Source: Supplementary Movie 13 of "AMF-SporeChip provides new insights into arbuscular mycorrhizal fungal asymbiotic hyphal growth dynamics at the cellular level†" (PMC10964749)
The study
The authors built a transparent PDMS microfluidic device that traps spores of arbuscular mycorrhizal fungi, soil fungi that live with plant roots. They film the spores and the hyphae that grow from them without any host plant, in shallow channels (about 10 µm high in the investigation zone) containing micron-sized obstacles, some of them circular.

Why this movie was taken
It follows hyphal behaviour in the device over several days. The fungus is very likely a Rhizophagus strain (which one is unsure), in liquid medium lacking sucrose. It is a single greyscale view, apparently phase contrast as in the paper's other movies, with no fluorescent marker visible. The large circular outline is probably an obstacle. The printed clock (hh:mm:ss) runs from 00:00:00 to 99:40:00 over 300 frames, about 20 min apart. Scale bar 100 µm.

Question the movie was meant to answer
How do individual hyphae, their tips and their contents behave over time in this confined space?

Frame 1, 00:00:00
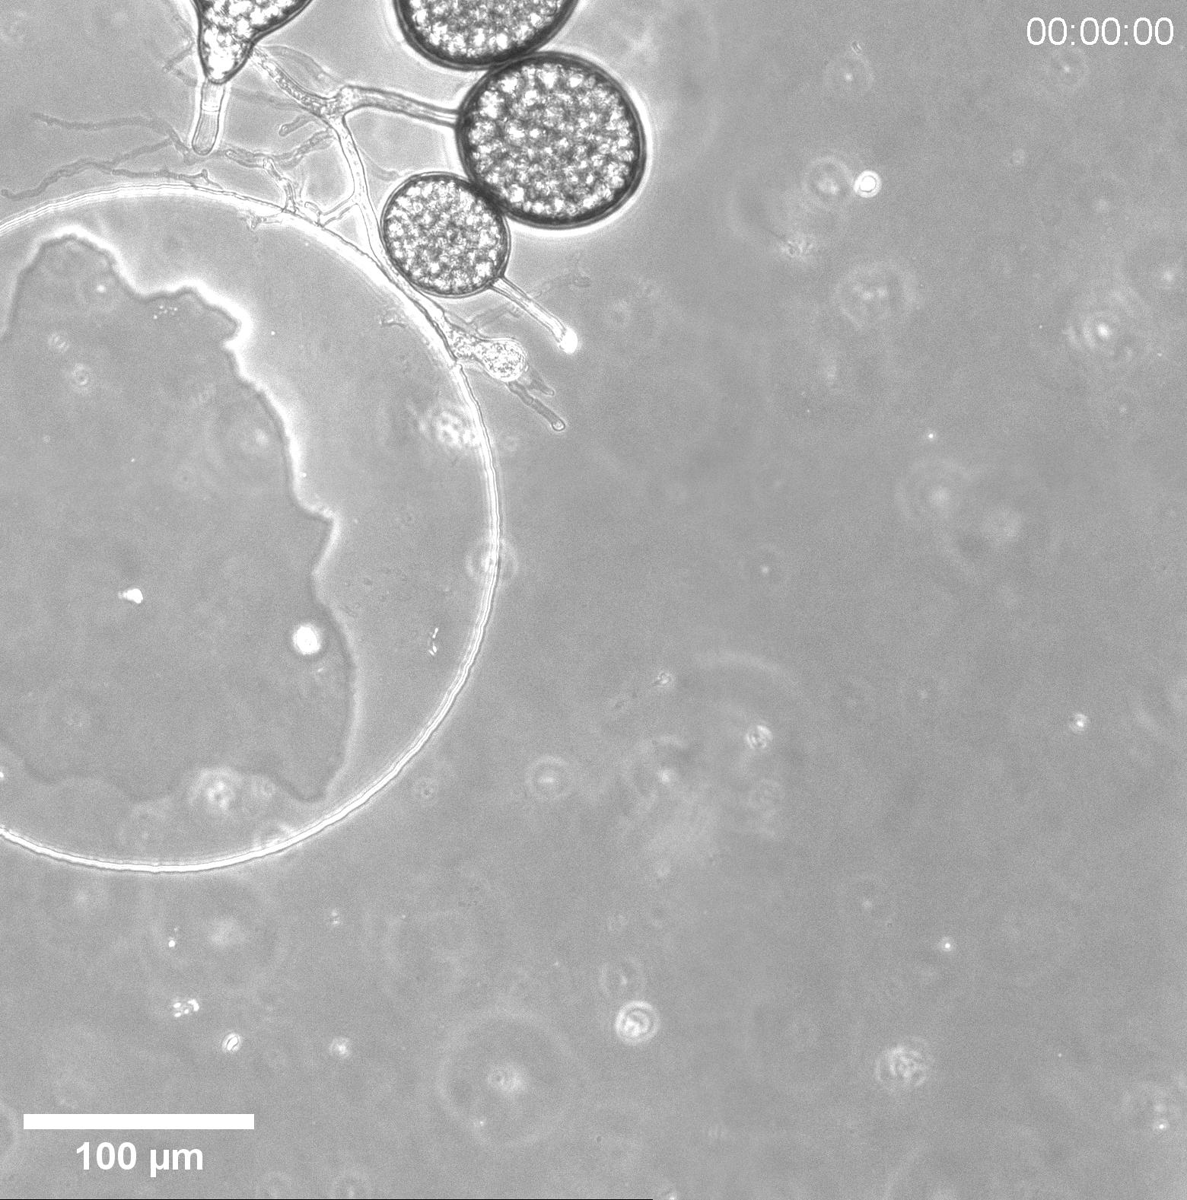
The system is a cluster of arbuscular mycorrhizal spores, each a large multinucleate cell that must fuel its first growth from its own stores. In other work, these fungi lack the genes to make long-chain fatty acids de novo and depend on host lipid, so a spore germinating without a root spends reserves its parent mycelium once received from a plant. Germination sends out a hypha, often through the old stalk (the subtending hypha). This tube largely lacks cross-walls and lengthens only at its tip, where vesicles deliver wall and membrane, while streaming cytoplasm carries nuclei, lipid and organelles forward. The movie asks how such tips and their contents behave in shallow, obstructed space.

The spores still look well provisioned: the two fully visible ones, about 80 and 55 µm across, are packed with refractile bodies, probably mostly lipid droplets. The smaller spore carries a short stalk with a bright end, which could be a severed stump or an emerging tip. The branched hyphae between the spores and the obstacle look pale and sparsely filled, so they are probably remnants of the parent mycelium; a granular swelling among them may be a small immature spore. No hypha yet explores the open channel, and one frame cannot show whether any tip is growing.

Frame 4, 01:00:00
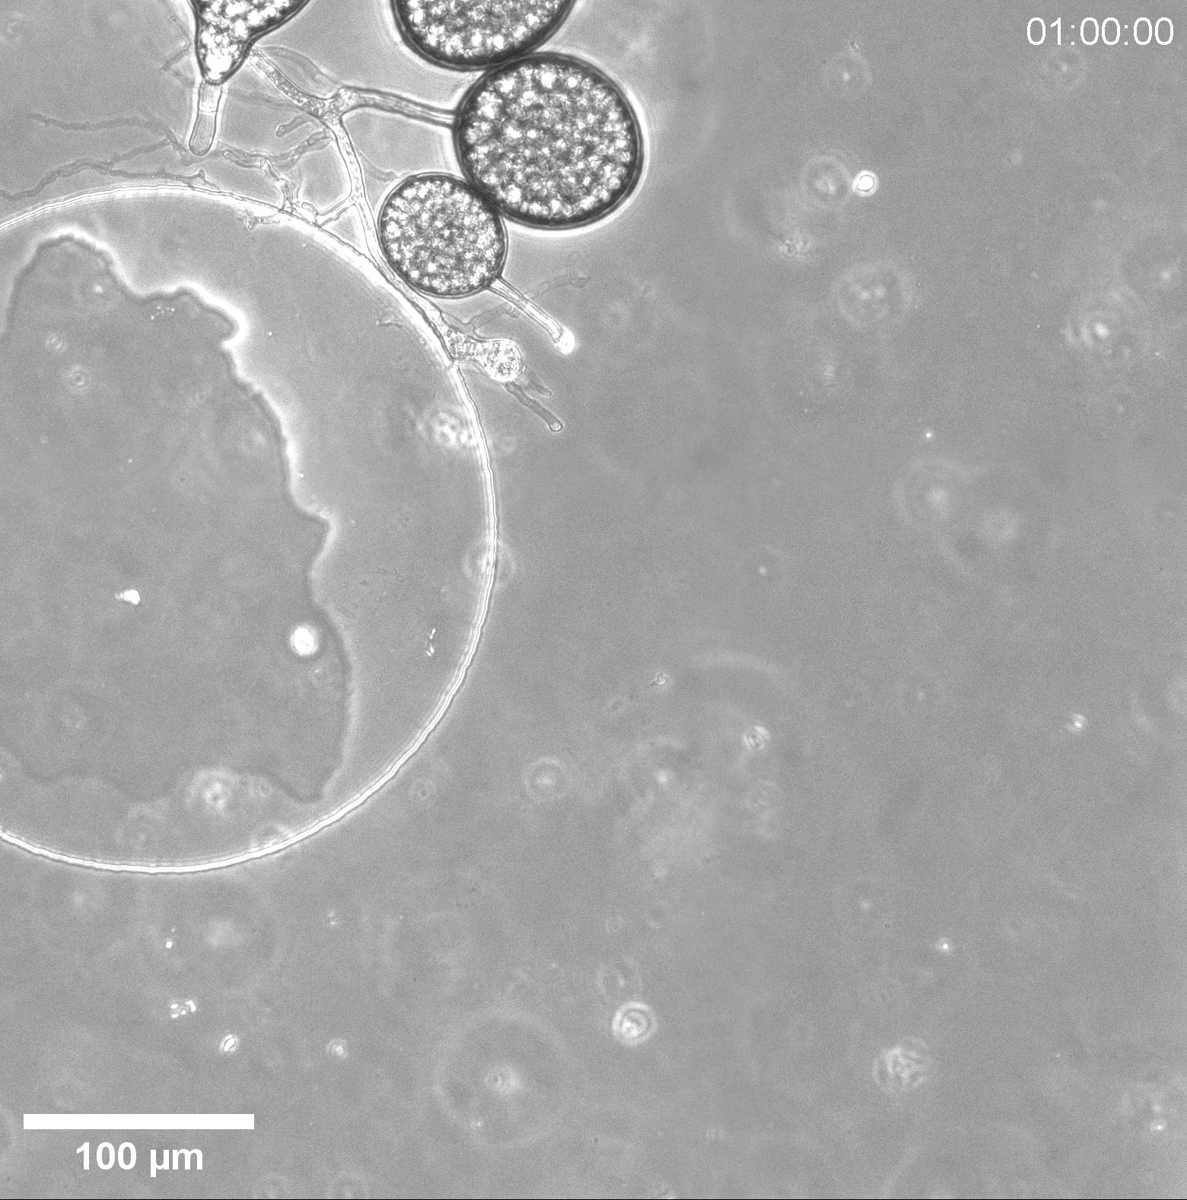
The spores have not begun visible outgrowth in this first hour. The bright-ended stalk of the smaller spore stays the same length relative to its neighbours, to within about 2 µm. In other work, healthy hyphae of these fungi often advance by a micrometre or more per minute, so a tip running at that pace would have gone tens of micrometres by now. That weakens the emerging-tip reading of the bright end and favours a severed or plugged stump, although a resting tip remains possible.

The thin pale hyphae stay fixed and unbranched, consistent with empty remnants. The wider old hypha joined to the larger spore differs: its walls stay still while the granules inside change arrangement, so it probably still holds living cytoplasm. The contents of the granular swelling rearrange even more, within 20 min and without enlarging its outline, which suggests something alive inside. The refractile bodies of the spores shift only slightly, through slow cytoplasmic movement or a small focus change. The spores show no loss of volume or obvious drain of reserves, and germination metabolism could be under way unseen.

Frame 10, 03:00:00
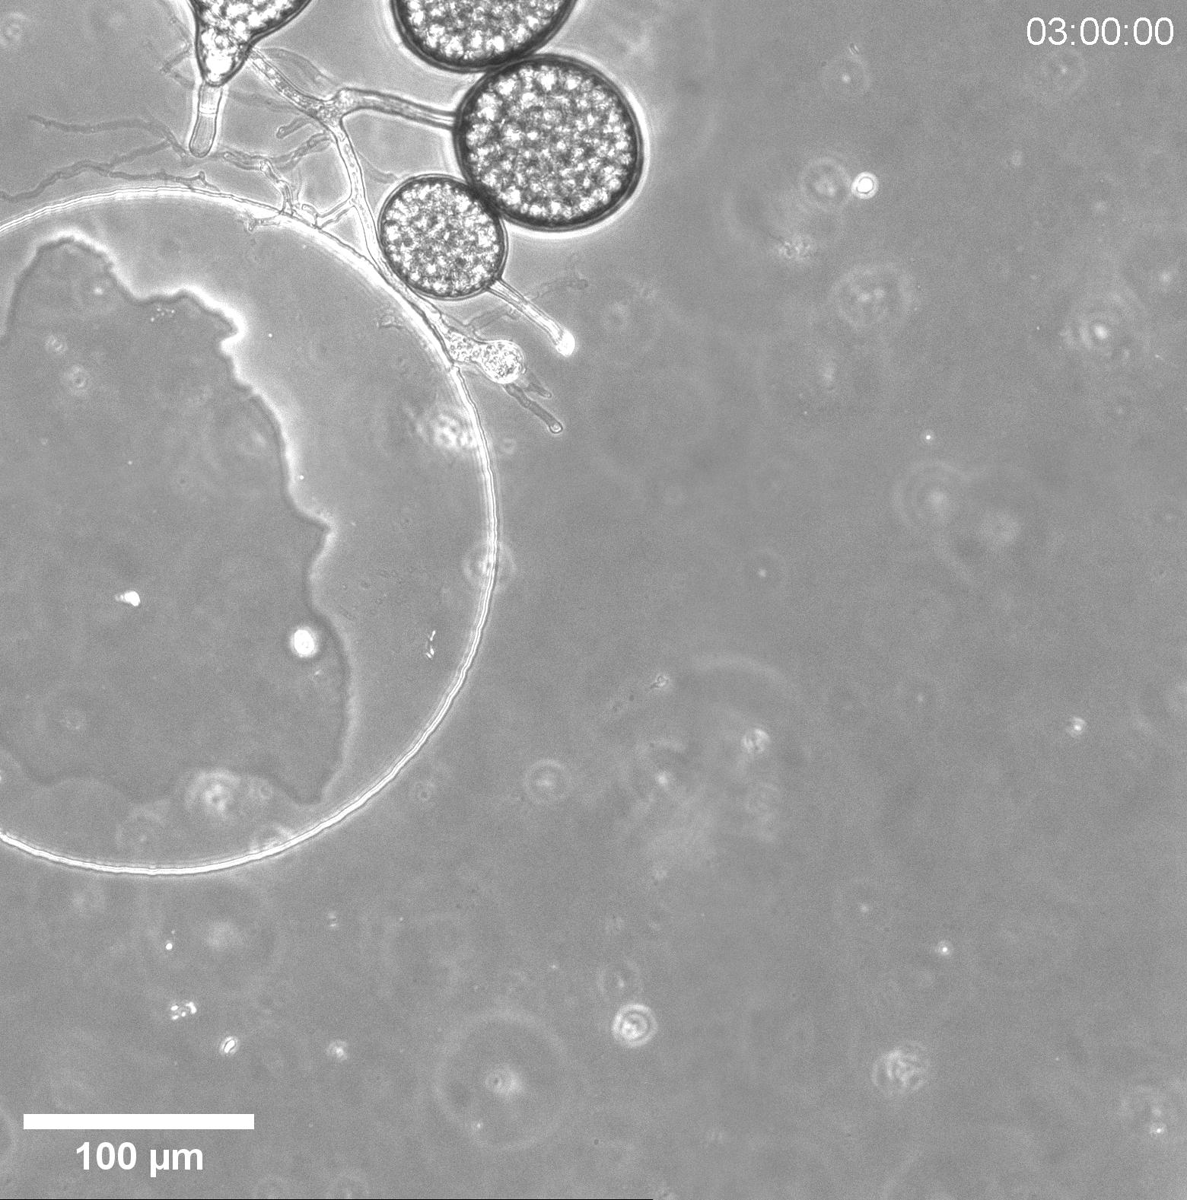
The spores are still in a lag before any visible outgrowth, now three hours long. The bright end of the smaller spore's stalk has not advanced relative to its neighbours. It looks slightly fuller and more evenly bright, but a small focus change could explain that. Two more hours without extension make a running tip very unlikely, leaving a plugged stump or a resting tip. The pale hyphae and the granular swelling also keep their shape, so nothing here suggests that the old mycelium is regrowing or that the swelling is filling as a young spore would.

Inside both fully visible spores the pattern of refractile bodies has shifted again while the spore outlines keep their size. Slow cytoplasmic movement could carry lipid droplets around in this way, but a changed focal plane would look similar, and frames 20 min apart cannot resolve streaming. The reserves therefore appear largely intact, with no sign yet of export into a hypha.

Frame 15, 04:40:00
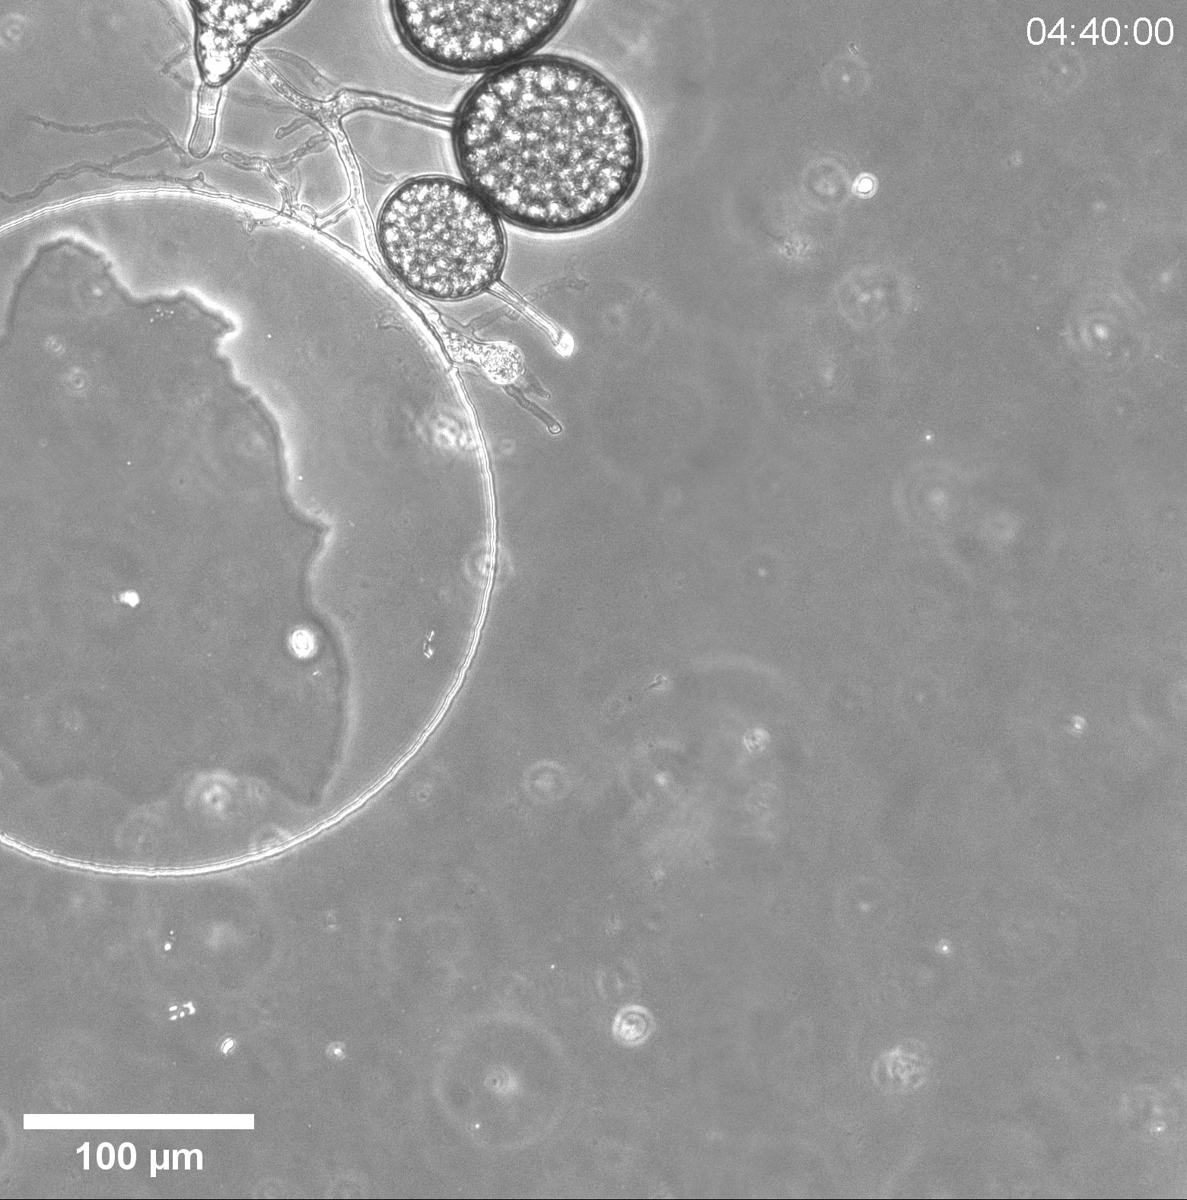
The spores remain in their lag, now 4 h 40 min long, and no germ tube has emerged from either stalk or wall. The smaller spore's stalk ends where it did before. Its bright end now looks less evenly filled, with small dark spots inside, but surrounding detail also changes sharpness, so focus cannot be separated from early rearrangement of its contents. No tip projects from it.

The refractile bodies inside both fully visible spores again differ slightly in pattern, with no net clearing and no shrinkage of the spores, so any early metabolism has not visibly drawn down the probable lipid store. The larger spore's subtending hypha and the branches it joins keep their walls fixed, while granules inside them keep changing position, so cytoplasm there is probably mobile although no front of contents advances. The granular swelling keeps its size while its interior churns, which fits neither a filling young spore nor a quiet resting one.

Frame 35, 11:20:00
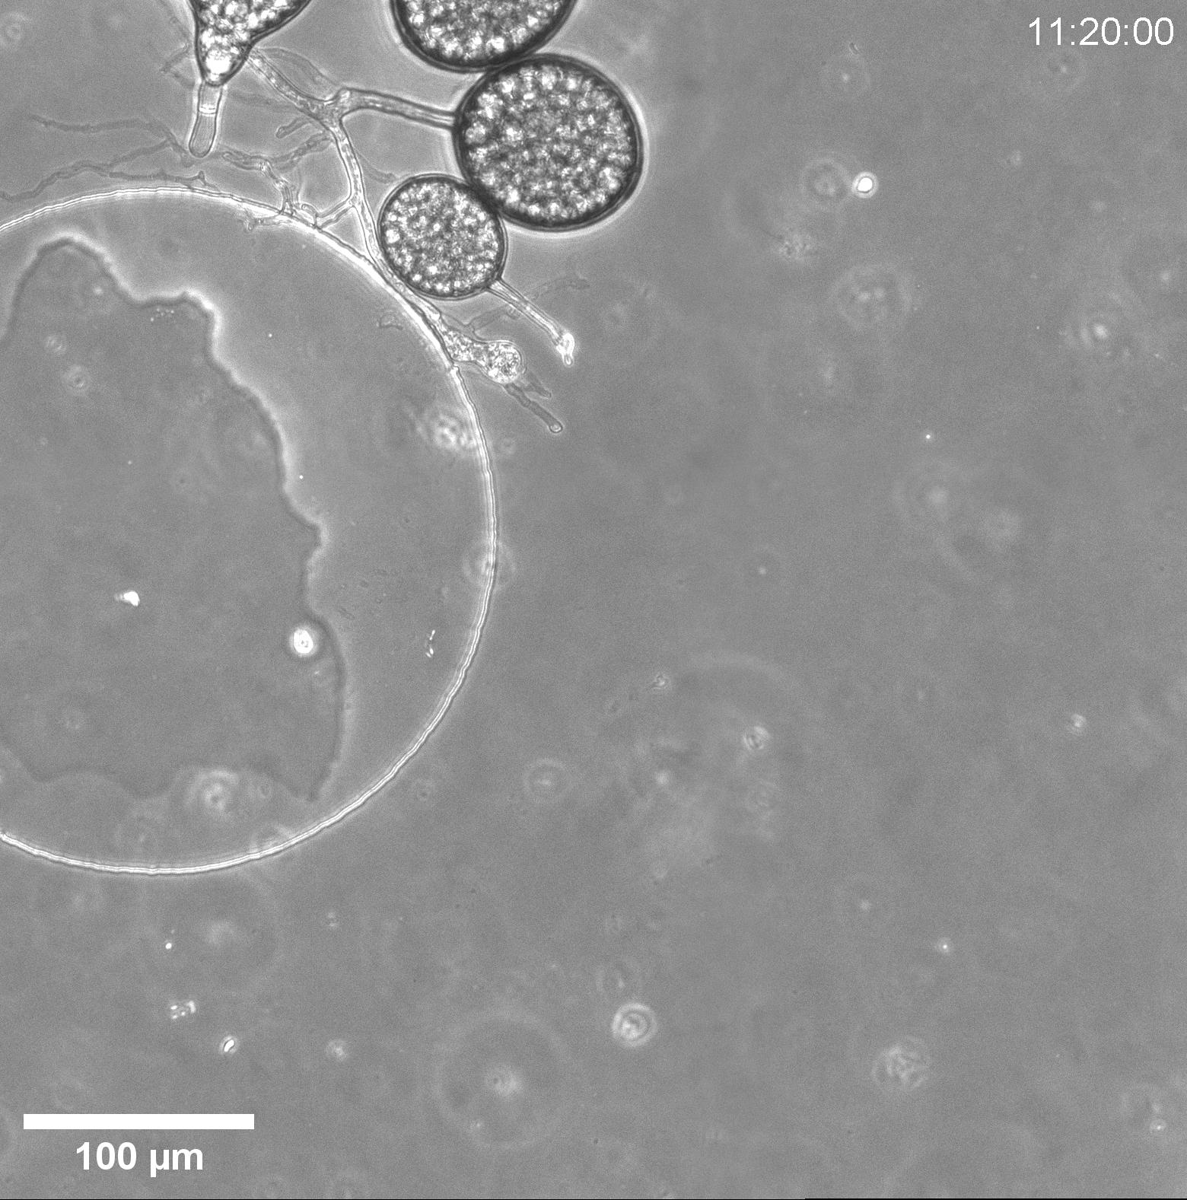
The smaller spore is starting to germinate through its old stalk. The stalk's bright end is still rounded at the start of this interval, bears a tiny bud at its lower edge by about 05:40, a clear nub by 08:20, and by 11:20 has drawn out roughly 4 µm into a narrow, downturned point. The stalk behind it keeps its length and position, so a focus change is unlikely. In other work, *Rhizophagus* spores often germinate by regrowth through the subtending hypha, where vesicles deliver new wall and membrane to the tip, and cut *R. irregularis* hyphae regrow by pushing tips through the septum that seals the wound (PMC7989550). Here the end was probably prepared during the first five hours, and extension is still far slower than in a running hypha. Leaking cytoplasm could look similar; sustained, tubular elongation would decide it. The inert plugged stump I favoured earlier now looks less likely.

The refractile contents of both visible spores again shift in texture, without clear depletion. The thin pale hyphae and granular swelling show no growth, so outgrowth is confined to this one stalk.

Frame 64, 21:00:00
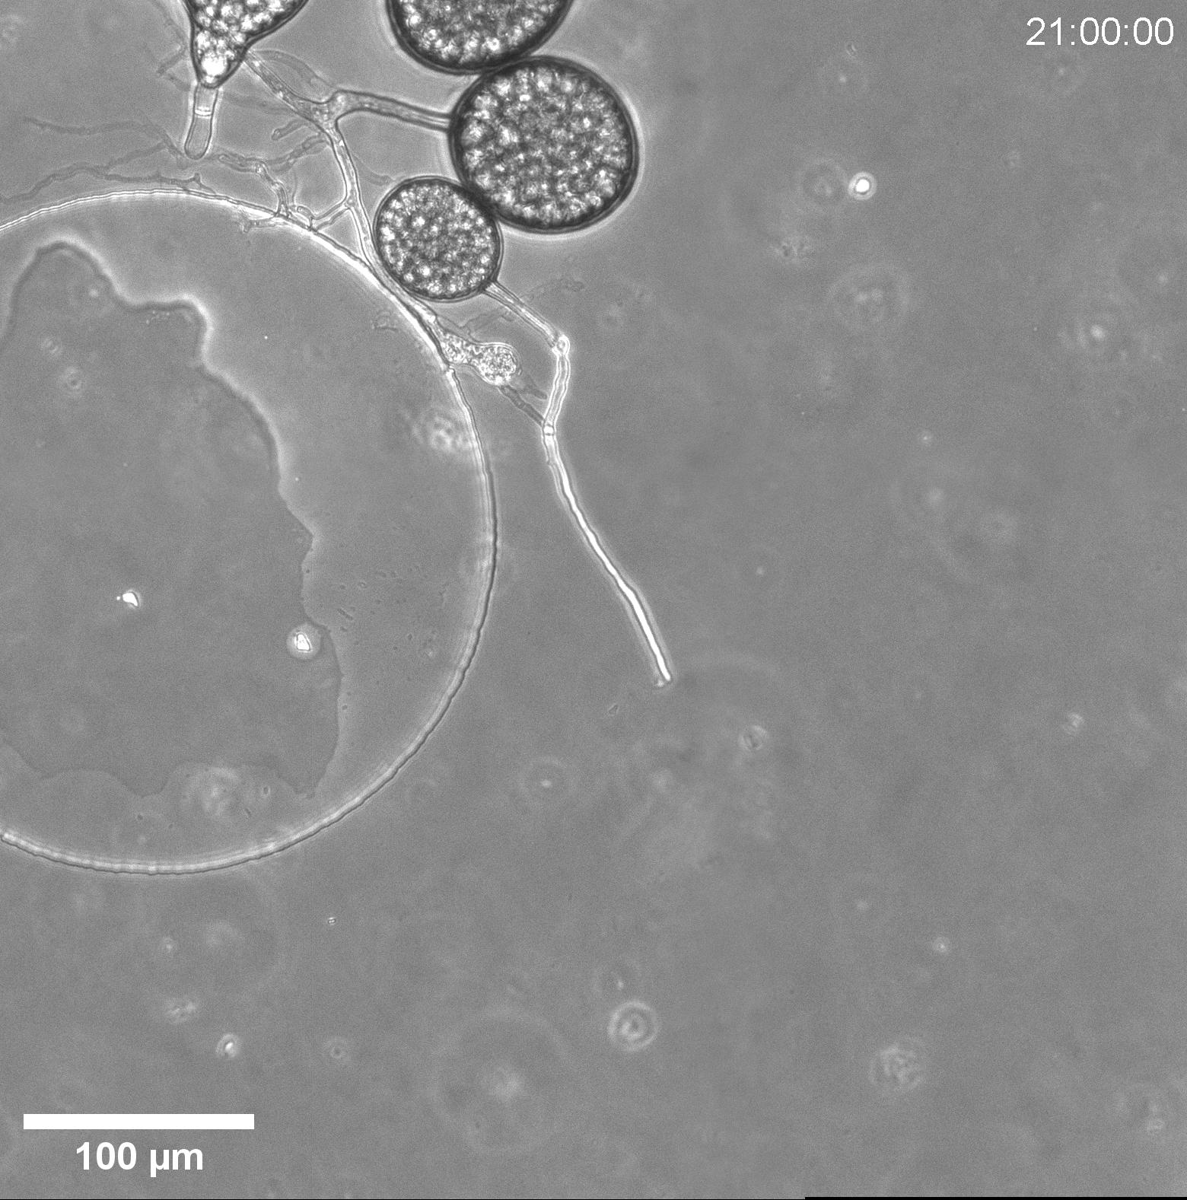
The smaller spore has germinated through its old stalk: the point has become a continuous tube about 160 µm long, which rules out leaked cytoplasm. Extension sped up from roughly 0.04 to 0.4 µm per minute, consistent with a tip progressively building up its supply of wall vesicles and turgor-driven expansion.

At about 16 h the tip met the blunt end of the old hypha beyond the granular swelling, then bent roughly 25–30° and continued into open channel without a visible pause. Deflection, or crossing close by, fits best; fusion is possible, since these fungi can fuse hyphae, but the old hypha shows no sign of filling.

The young tube is brightest over its distal part, perhaps because cytoplasm is concentrated behind the tip, though depth also affects contrast. The spore keeps its size and refractile stores, as expected when so thin a tube holds only a few percent of its volume. The other visible spores remain without outgrowth.

